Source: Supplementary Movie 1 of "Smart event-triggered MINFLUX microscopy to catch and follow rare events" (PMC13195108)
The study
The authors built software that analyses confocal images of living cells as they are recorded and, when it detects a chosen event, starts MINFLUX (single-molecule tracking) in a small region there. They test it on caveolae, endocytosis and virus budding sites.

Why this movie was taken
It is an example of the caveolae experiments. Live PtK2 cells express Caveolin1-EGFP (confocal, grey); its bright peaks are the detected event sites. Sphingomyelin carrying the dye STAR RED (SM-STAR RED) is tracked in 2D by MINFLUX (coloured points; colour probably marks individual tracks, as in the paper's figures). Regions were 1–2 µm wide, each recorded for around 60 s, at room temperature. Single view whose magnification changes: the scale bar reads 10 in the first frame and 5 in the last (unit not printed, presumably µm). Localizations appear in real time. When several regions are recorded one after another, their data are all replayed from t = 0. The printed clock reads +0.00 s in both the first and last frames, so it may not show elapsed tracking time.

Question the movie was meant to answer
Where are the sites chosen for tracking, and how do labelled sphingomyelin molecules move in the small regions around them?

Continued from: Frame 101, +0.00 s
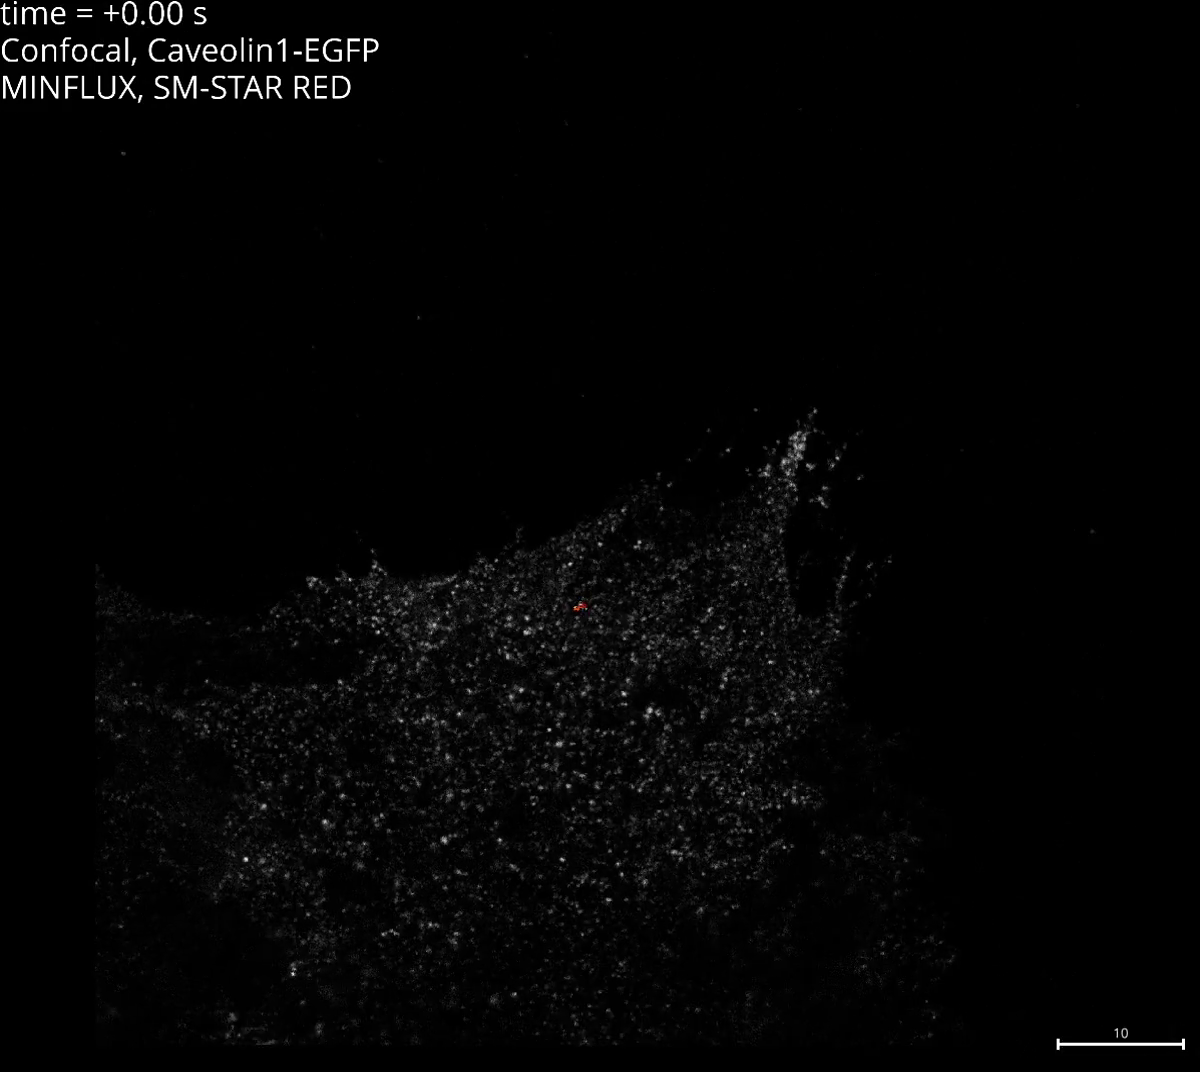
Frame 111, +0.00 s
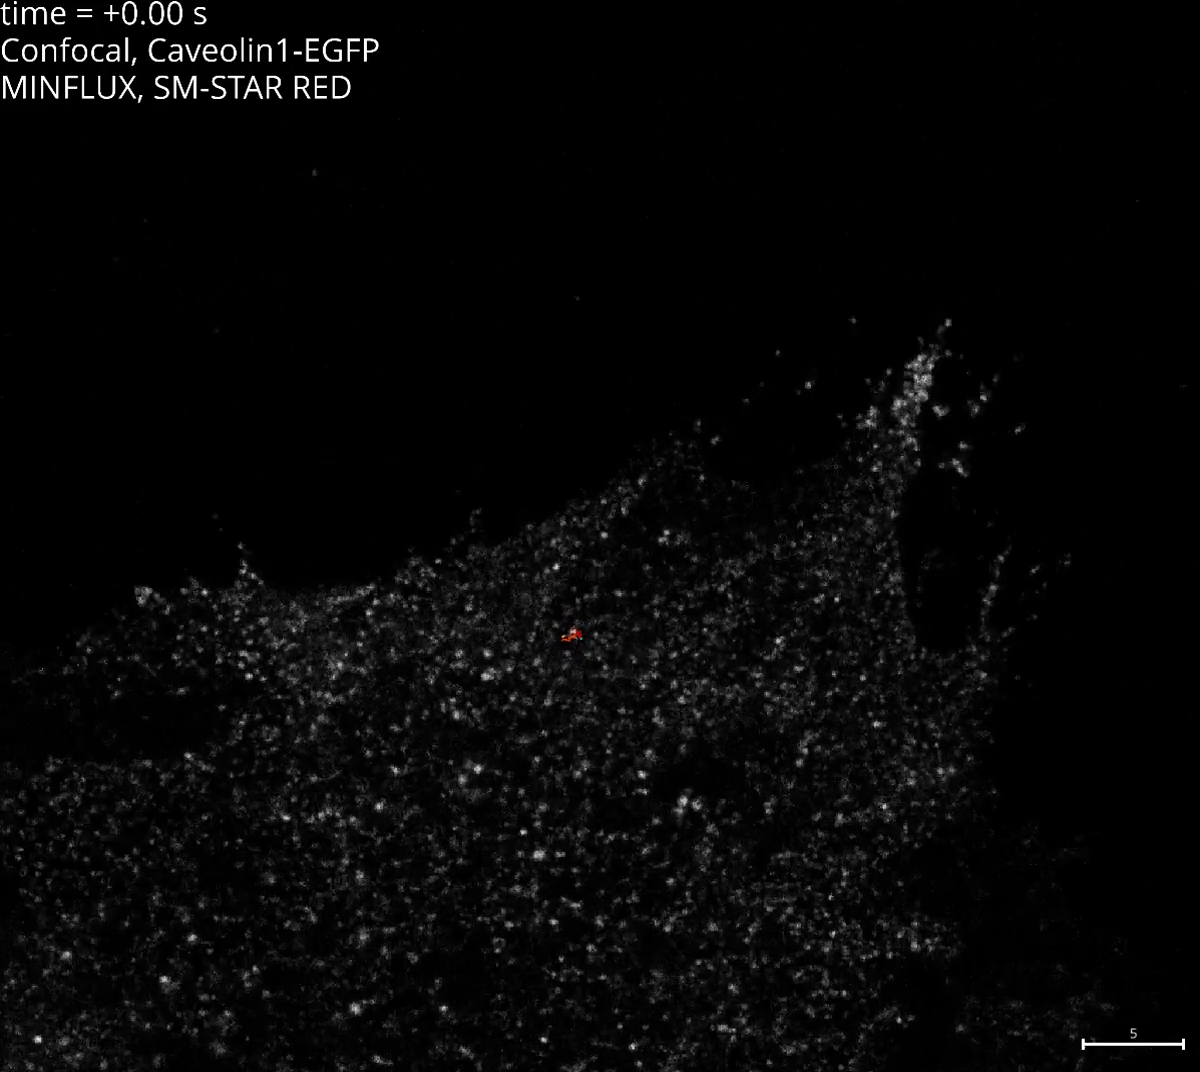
The cell shows no biological change here: the clock stays at zero while the view closes in again, with the Caveolin1-EGFP puncta and SM-STAR RED localizations keeping their arrangement. As before, this stillness is no evidence of immobile caveolae or trapped sphingomyelin.

The localizations at 0 s already span about 1 µm around the second site's punctum. MINFLUX normally follows one molecule at a time, and a freely diffusing lipid would need on the order of a second to cross that distance. The spread is therefore probably several tracks, or a short stretch of time shown together, rather than one sudden jump.

This punctum lies in an evenly dotted part of the cell, about 6 µm inside the free edge and roughly 5 µm nearer to it than the first site. It is away from the larger bright assemblies deeper in the cell body and from the pointed corner, where caveolin merges into a dense band. The mostly free wandering seen earlier belongs to the first site, so this one will test whether lipid behaves alike nearer the edge; lipid among clustered caveolae could behave differently and is not sampled in this view.

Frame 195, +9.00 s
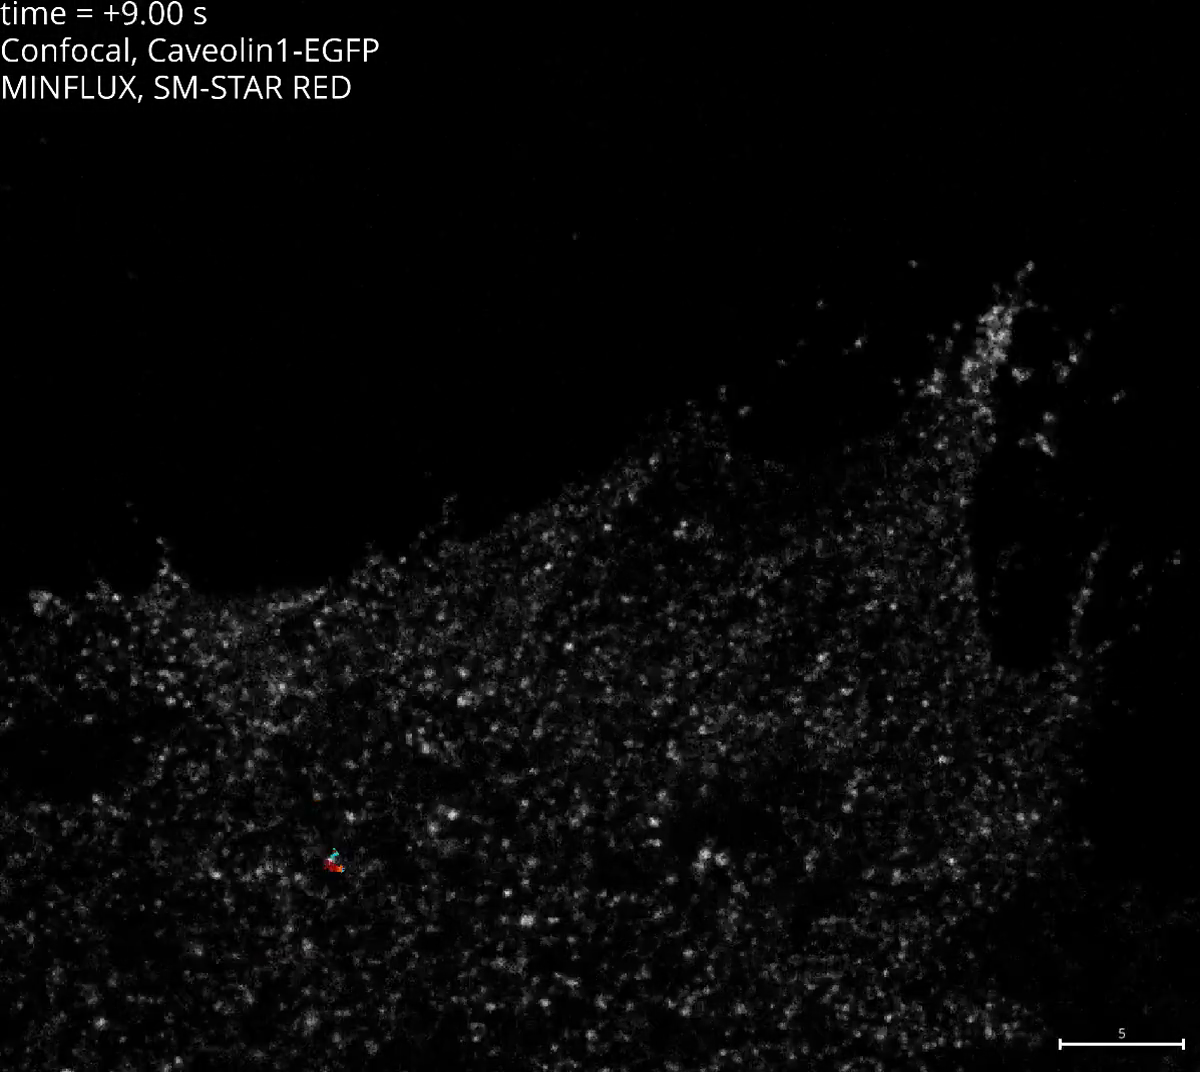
Sphingomyelin again moves through the membrane around a caveolin punctum, here the second site, and crosses it without being lastingly captured. At 0 s, tracks already skirt the lower and right rim of the punctum, one running about 0.7 µm in from caveolin-poor membrane. By 4 s a long path, probably one molecule, has passed over the bright core and out into the upper flank. Between 9 and 50 s most new tracks stay beside it: one spreads over roughly 0.45 µm along the left rim, others tangle in caveolin-poor membrane above. Because the core was crossed earlier, this is probably chance sampling rather than exclusion. A knot about 0.1 µm wide at the upper right rim could be brief slowing near a caveola, but a similar knot lies just outside, so ordinary membrane corrals could explain both.

As the view widens and the clock rewinds, these tracks are replaced by others at a third punctum, about 13 µm away and roughly 11 µm inside the free edge. The change is again one of displayed site, not of lipid movement.

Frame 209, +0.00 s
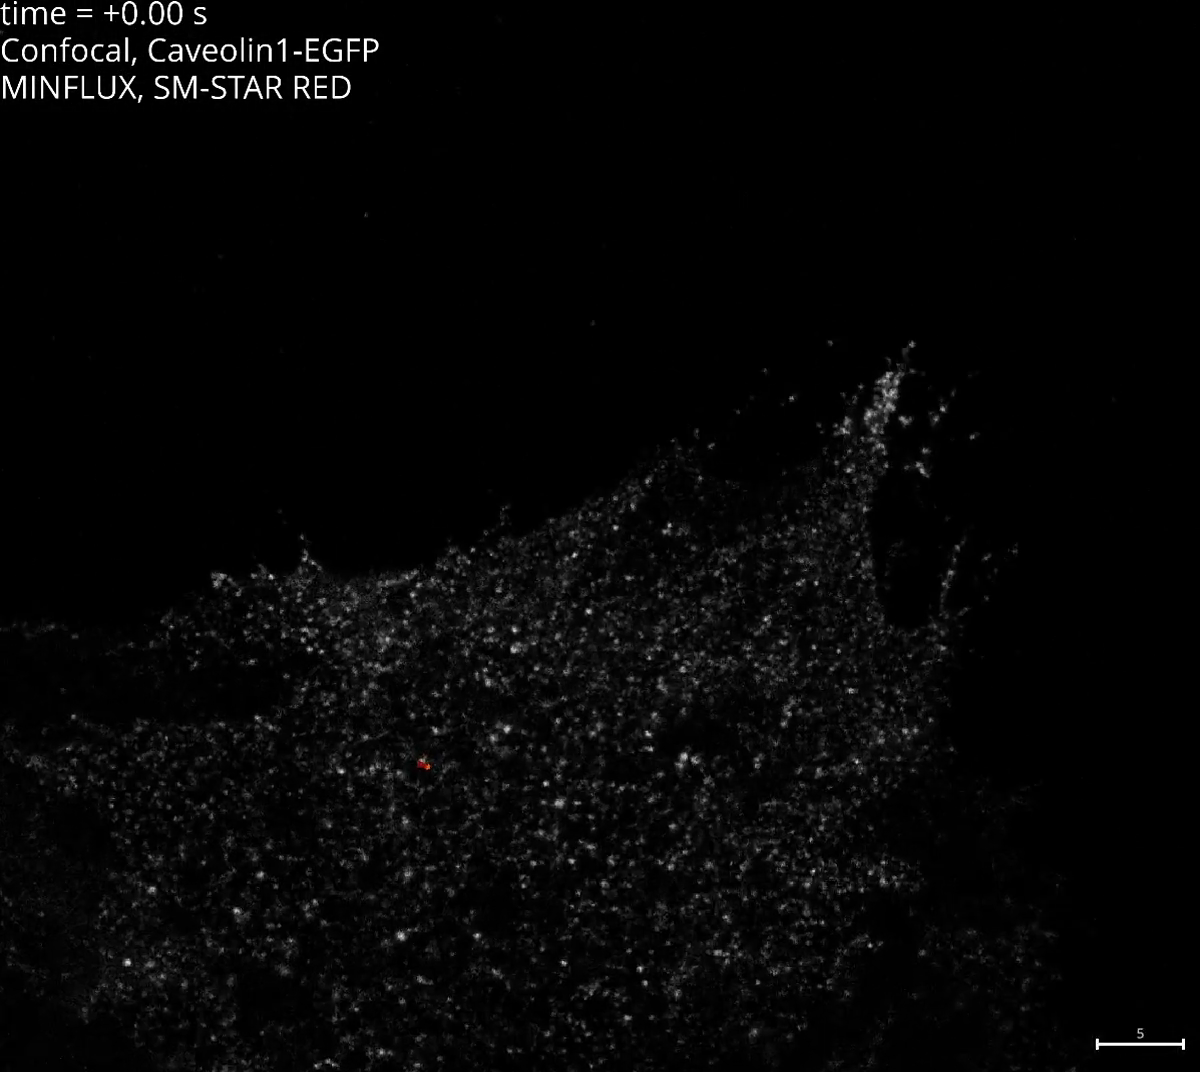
The cell undergoes no new change here: the clock rewinds from 9 s to 0 s and the view widens, then begins closing in again, so the shrinking set of SM-STAR RED tracks is not sphingomyelin leaving or being internalised. Read forward, localizations at 0 s already span roughly 0.8 µm, and by 9 s the pooled tracks, including one reaching the edge-facing side, cover about 1 µm. As at the earlier sites, this fits lateral diffusion through membrane around the caveolin assembly, though pooled tracks give no rate.

The tracks stay at the third site, about 11 µm inside the free edge and 5 µm from the first site, in similar, evenly dotted cell-body membrane where tension and adhesion are probably alike. The second site lies some 5 µm nearer the edge. Mostly free passage at both of those sites makes it look less like a quirk of one punctum, but says little about the caveolin-dense corner.

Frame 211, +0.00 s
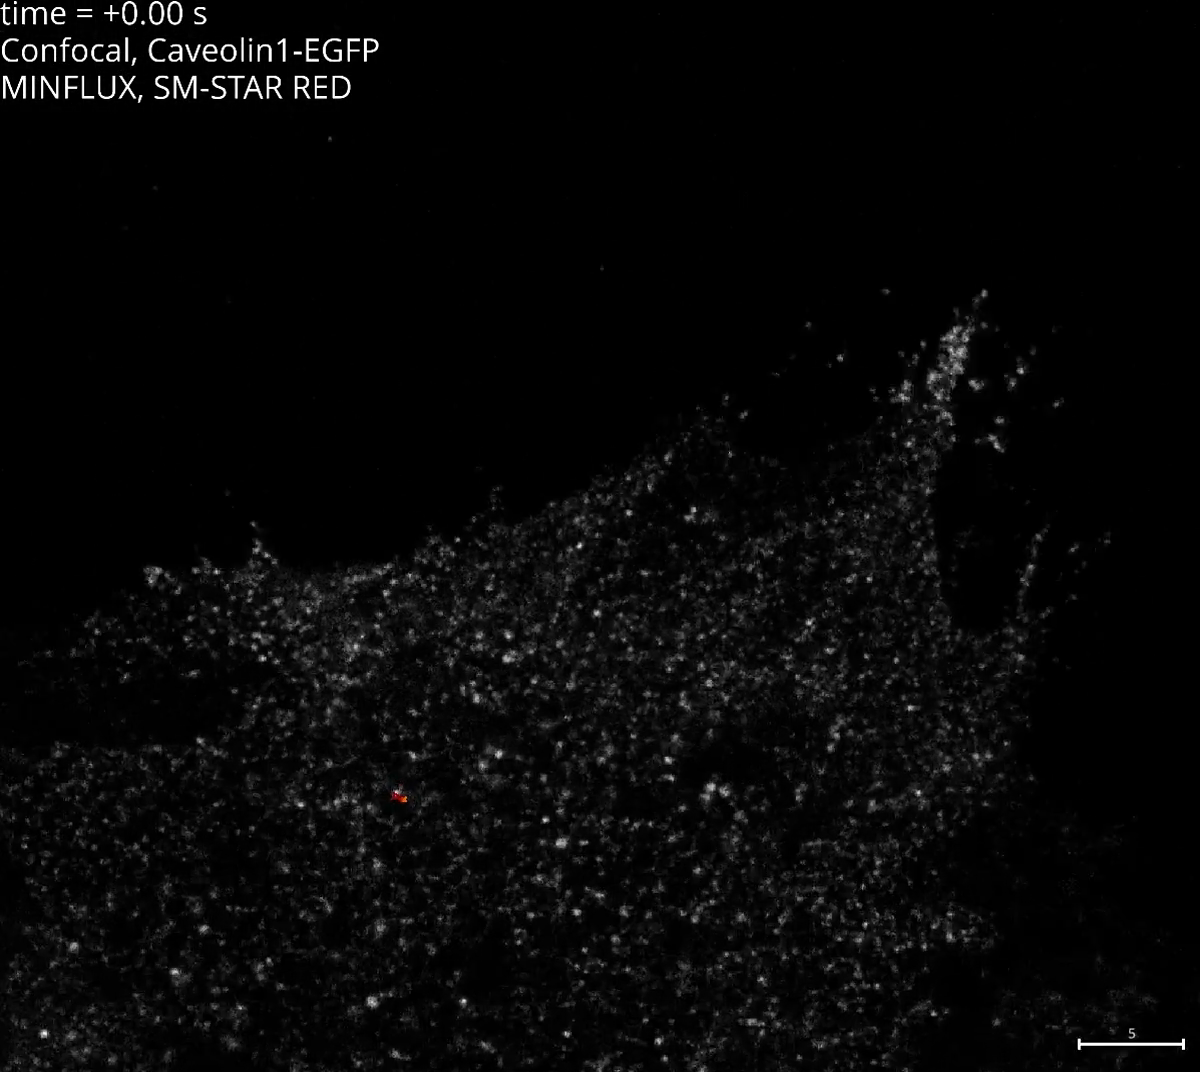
The cell shows no new biological change: the clock stays at 0 s while the view closes in, and the Caveolin1-EGFP pattern keeps its arrangement. The SM-STAR RED localizations remain at the third site, about 11 µm inside the free edge and still roughly 0.7 µm across. This adds nothing on lipid speed or caveola mobility.

The view does show how selective the sampling is. The pointed corner, where caveolin merges into a dense band, lies about 33 µm from the probed site. Caveolin puncta there are also scattered beyond the main cell body, across a nearly caveolin-free gap, probably on retraction fibres or membrane fragments left as the edge withdrew. In some other migrating cells caveolae gather at the rear, where they form in response to low membrane tension (PMC6863396). This corner could be such a retracting zone, but a static caveolin pattern cannot show its direction of movement.

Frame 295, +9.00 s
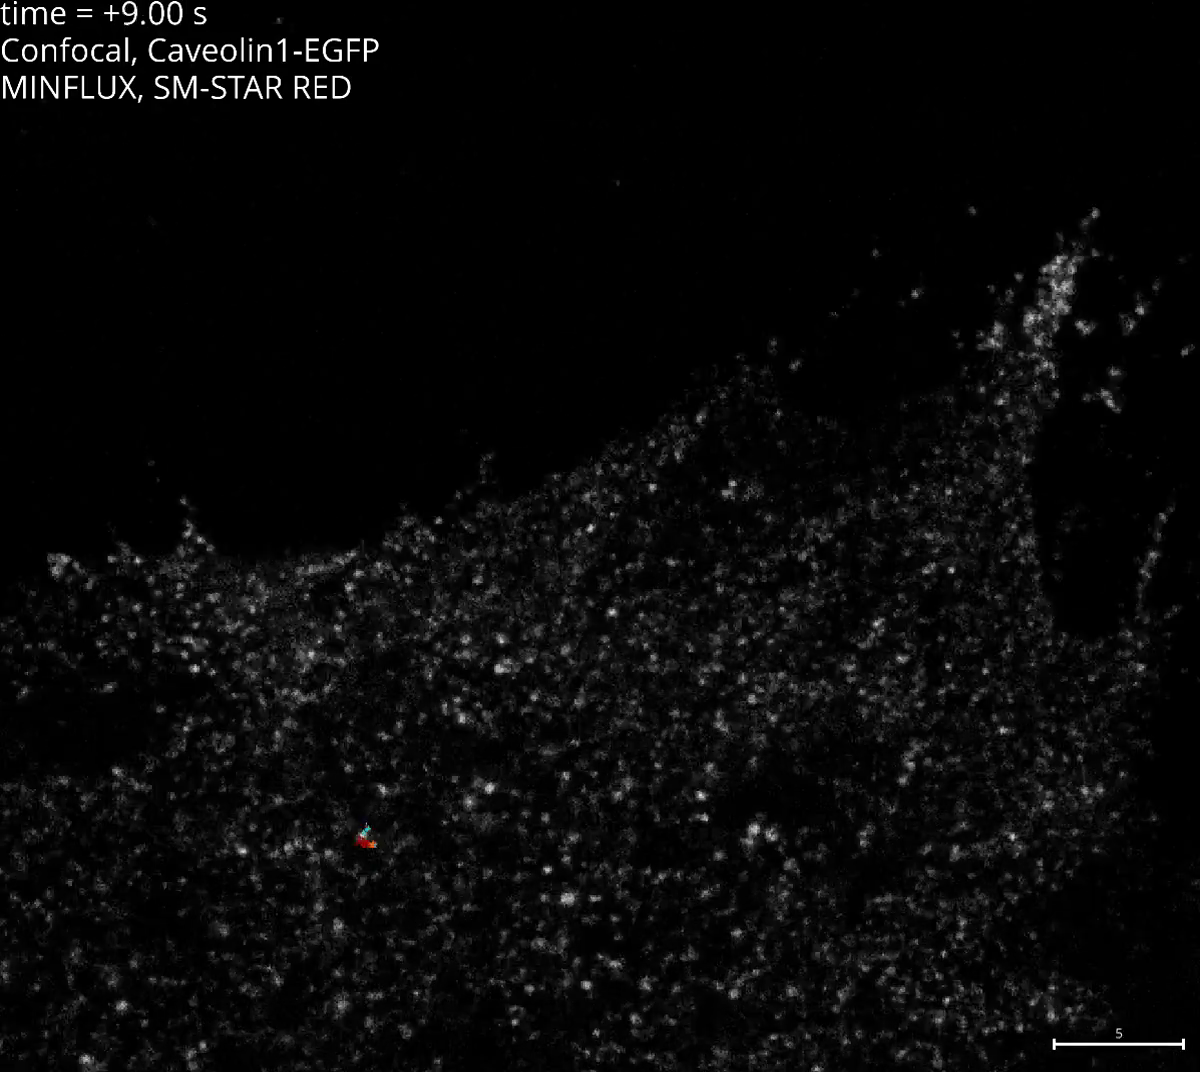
Sphingomyelin spreads through the membrane around the third caveolin punctum, reaching its core without lasting capture. At 0 s one dense path covers about 0.5 µm below the punctum and probes the lower core. By 9 s another follows the dim Caveolin1-EGFP arm for about 0.4 µm, possibly passing small caveolin assemblies. Tracks sample the left and upper flanks by 38 s, and by 50 s a sparser path overlaps the core again.

The strongest sign of slowing, a compact tangle with a dense centre about 0.15 µm wide, appears around 40 s roughly 0.3 µm from the core, where caveolin signal is low. Brief confinement by the actin-based membrane skeleton could explain it, as could repeated chance returns or a caveola that moved there after the confocal snapshot.

This is the first close view of the site about 11 µm inside the edge, nearly 13 µm from the second site and 5 µm from the first. Its tracks are new, so it gives a third, independent example of lipid passing a caveolin assembly. The clock then rewinds to 9 s, so the reduced tracks do not mean lipid loss.

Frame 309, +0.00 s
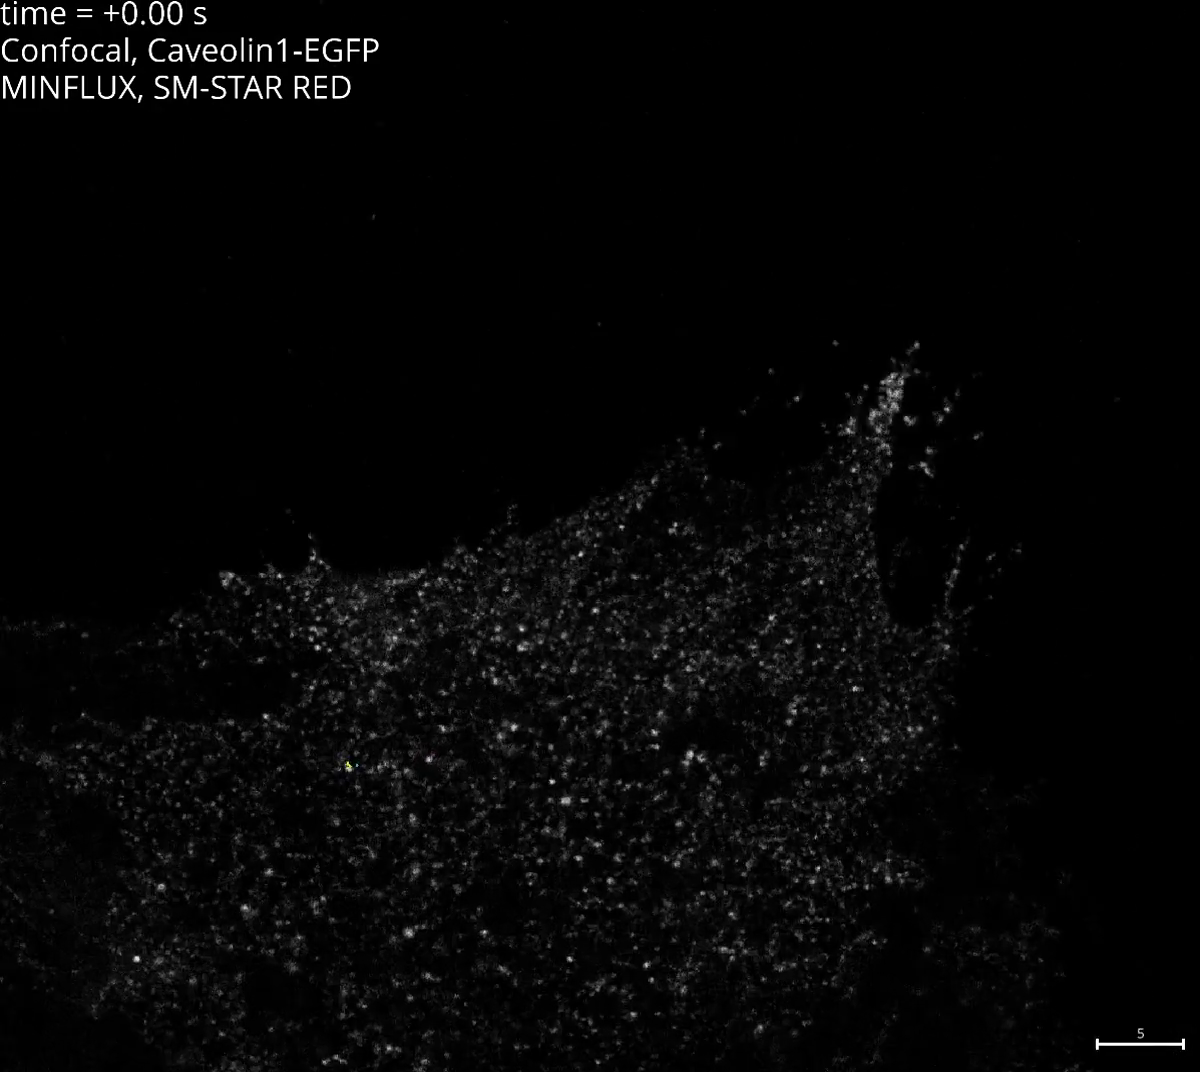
The cell shows no new biological event: the clock rewinds from 9 to 0 s and stays there, so the shrinking SM-STAR RED tracks do not mean lipid loss. The localizations then switch to another patch of membrane about 5 µm from the last one, farther from the pointed corner. The Caveolin1-EGFP pattern keeps its arrangement, so this is a change to a fourth displayed site, not a caveola or lipid moving there.

Both patches lie about 11 µm inside the free edge, so depth alone cannot tell such sites apart; their positions along the cell do.

With regions only 1–2 µm wide, the two patches should not overlap, making this caveolin site a separate test of sphingomyelin passage. It lies roughly 5 µm from a caveolin-poor strip toward the flanking area, perhaps a cell boundary or out-of-focus membrane. The first localizations, within about 0.5 µm, cannot yet show whether lipid passes or lingers.

